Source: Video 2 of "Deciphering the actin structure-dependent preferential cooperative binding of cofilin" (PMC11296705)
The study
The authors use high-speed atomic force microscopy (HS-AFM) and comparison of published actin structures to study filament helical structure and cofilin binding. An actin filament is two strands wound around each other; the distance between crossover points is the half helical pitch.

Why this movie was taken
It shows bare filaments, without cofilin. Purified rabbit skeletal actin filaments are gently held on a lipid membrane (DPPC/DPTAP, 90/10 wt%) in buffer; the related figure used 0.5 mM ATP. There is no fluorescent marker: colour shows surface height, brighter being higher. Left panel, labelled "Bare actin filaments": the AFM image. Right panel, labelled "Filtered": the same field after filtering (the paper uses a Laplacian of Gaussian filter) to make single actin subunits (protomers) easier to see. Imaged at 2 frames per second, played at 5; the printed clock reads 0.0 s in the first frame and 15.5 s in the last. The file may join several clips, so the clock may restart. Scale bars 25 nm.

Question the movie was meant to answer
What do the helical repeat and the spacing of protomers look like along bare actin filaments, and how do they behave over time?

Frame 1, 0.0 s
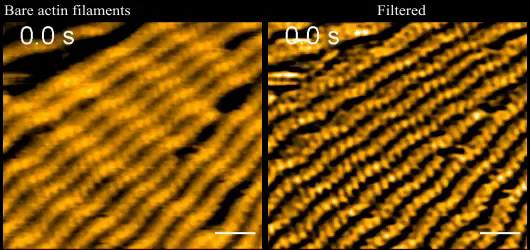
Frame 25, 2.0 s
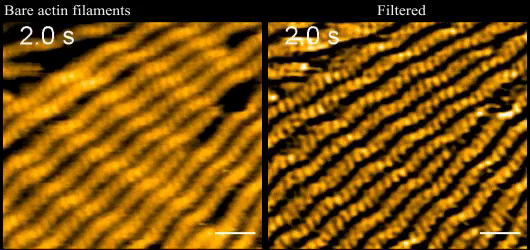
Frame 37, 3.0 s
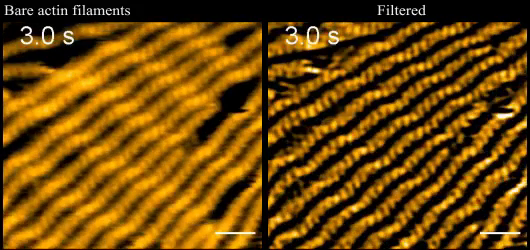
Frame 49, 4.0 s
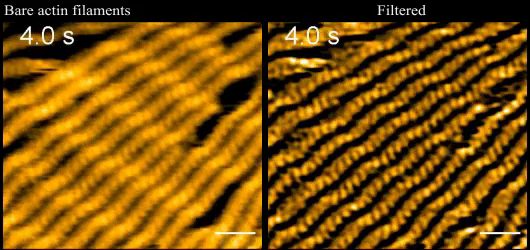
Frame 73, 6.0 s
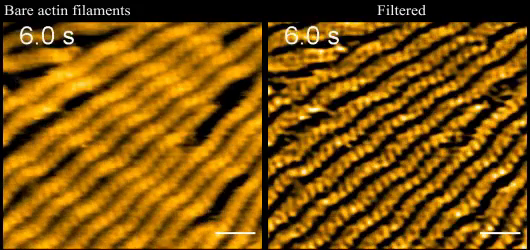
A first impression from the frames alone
Bare filaments seem to keep short and long half helices at fixed sites. My notes put measured half helices at about 30 to 37 nm depending on site (mean 35 nm), while any one site varies only 1 to 2 nm from scan to scan with little or no lasting trend. Site-to-site differences larger than the repeat error suggest a lasting local twist pattern rather than fast fluctuation. From known actin geometry (about 5.5 nm between protomers along a strand, two staggered strands, so about 2.75 nm axial rise per protomer), 30 nm is about 11 protomers and 35 to 36 nm about 13. Inference: some half helices may hold about two fewer protomers without any cofilin, held for at least 15 s by the lipid, neighbours or a different protomer state. Such pre-twisted stretches could be preferred sites for cofilin. Filament bending, drift within a scan and error in picking crests could also create fixed differences.

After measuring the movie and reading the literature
Fixed short actin repeats, partly image distortion
In one packed field of bare actin, some filament stretches stay shorter than others for 15 seconds; none of the 27 measured has lost the proposed two subunits, part of the difference looks like uneven picture scale, and the rest is lasting but unexplained.

Do bare actin filaments keep short and long half helices at fixed places, and have the short ones lost about two protomers?

Tests that went against my reading come first. If uneven picture scale were fixed to the scanner, lengths should follow the raft's slow drift; the measured slope had the wrong sign (-0.042 +/- 0.033 against 0.032 nm/nm), although the drift was only about 10 nm. Scale explains little outside the four central filaments. And rungs per half helix still differ between sites, more than in noise-matched synthetic filaments, and persistently.

What is seen. In 27 half helices on 11 filaments of one field, site averages run from 30.8 to 36.2 nm; their spread is 1.36 nm where scan noise would leave 0.25, and the movie's two halves agree at r = 0.89. Fixed sites are real in the pixels. Lengths follow image position and filament angle across separate filaments.

Protomer ripple gives an internal ruler. Rung spacing also changes smoothly across the field, 5.29-5.75 nm, and shrinks with length: r = 0.66 over 27 sites (95% 0.30-0.89), 0.93 in 15 central sites, 0.35 in the other 12. Dividing it out removes 43% of the length variance overall (95% -4 to 71%), 80% centrally and 8% elsewhere. So uneven scale is a good account of the central raft and a partial one overall. The Methods say piezo nonlinearity was corrected before analysis; that the video is uncorrected is inference.

The boldest claim I keep is about the proposed loss of two protomers. Synthetic filaments with a single 11-protomer stretch read 5.15-5.37 rungs; 0 of 27 sites reach that. Two of 27 (5.68, 5.75) fall in the 12-protomer range, both at the blurred left edge. The mean, 6.09, matches an ordinary 13.2-protomer filament (6.06). This holds for this field only. In Video 3, 4 of 10 half helices, all in ADP filaments, read as low as 11-12 protomers; I distrust the weak rungs there but set that test aside after seeing it.

What is untested: whether the remaining count differences are twist or trace error at edges; crest picking itself looks too small in my control. Rotated scans or raw data would decide. No link to cofilin was tested.

The source paper plots three half helices of this field in Figure 4A and describes fluctuation, not fixed sites; Ngo 2015 inferred natural pitch variation from populations. Verdict: pattern confirmed; missing-pair reading not supported; image scale a likely part; a small lasting residue remains open.

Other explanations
1. About two fewer protomers (11 vs 13) at short sites. 0 of 27 in the 11-protomer range. Under 3% for this field.
2. Smaller lasting twist differences (about 12.5-13.9 per half helix on the synthetic calibration, 2 of 27 near 12). For: persistent counts beyond the noise-matched control. Against: the two lowest sites are at the blurred left edge (filaments 3 and 6), and several high ones beside the slit (filament 4) or near the raft's lower edge (7). About 30%.
3. Local trace or edge error (overlap, slit, unresolved rungs) producing a constant bias. Fits the edge location of extremes and the 80% vs 8% contrast; not tested separately. About 35% as main cause of the residual.
4. Crest-picking bias from protomer register. The 2015 paper estimates +/-2.3 nm per half helix by tallest-peak picking, but my smoothed crest fit gave only 0.17-0.33 nm site SD on synthetic filaments at six roll angles. Weakened.
5. Real axial compression at fixed count. Predicts the same joint shrinkage; not excluded, about 5-10%, helped by the failed drift test.
6. Within-scan drift: at most 2.3 px over 227, about 1%; too small.
7. Cut filament ends make apparent 25-30 nm repeats at the slit; the clearest were not among the 27.

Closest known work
PMC11296705 (source, opened): variable protomer number and length in this same bare field, described as fluctuation; proposes that naturally supertwisted stretches favour cofilin. PMC4337605 (Ngo 2015, opened, passages): bare 36.8 +/- 4.3 nm, paracrystals 36.5 +/- 3.0 nm, natural pitch variation inferred after subtracting error. PMC5429659 (abstract only): piezo nonlinearity and drift distort scanning-probe images. Left as new: only the site-by-site persistence over 15 s in one field, and the check of length against rung spacing; a biological cause is not shown.

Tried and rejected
Trough-to-trough lengths also persist (r = 0.90) but are noisier and include cut ends. Scale-model fits: implausible y/x ratio. Rung tilt opposes long-pitch tilt in 5 of 6 filaments tested (near zero in filament 9), as expected for the one-start helix, so rungs are read through the model, not as protomer pairs.
Video 3 count test set aside after seeing it, so not neutral: 4 of 10 half helices read 4.96-5.39 (all in ADP filaments), which at face value is 11-12 protomers; the two ADP.Pi filaments read 6.17-6.49. Spacings scatter from 5.2 to 6.3 nm and contrast is often low, so I draw no conclusion, but this speaks against calling all bare half helices normal.
The first noiseless control also gave one normal site at 6.42 (38.7 nm, next to the simulated end).
Drift test for scanner origin came out with the wrong sign.

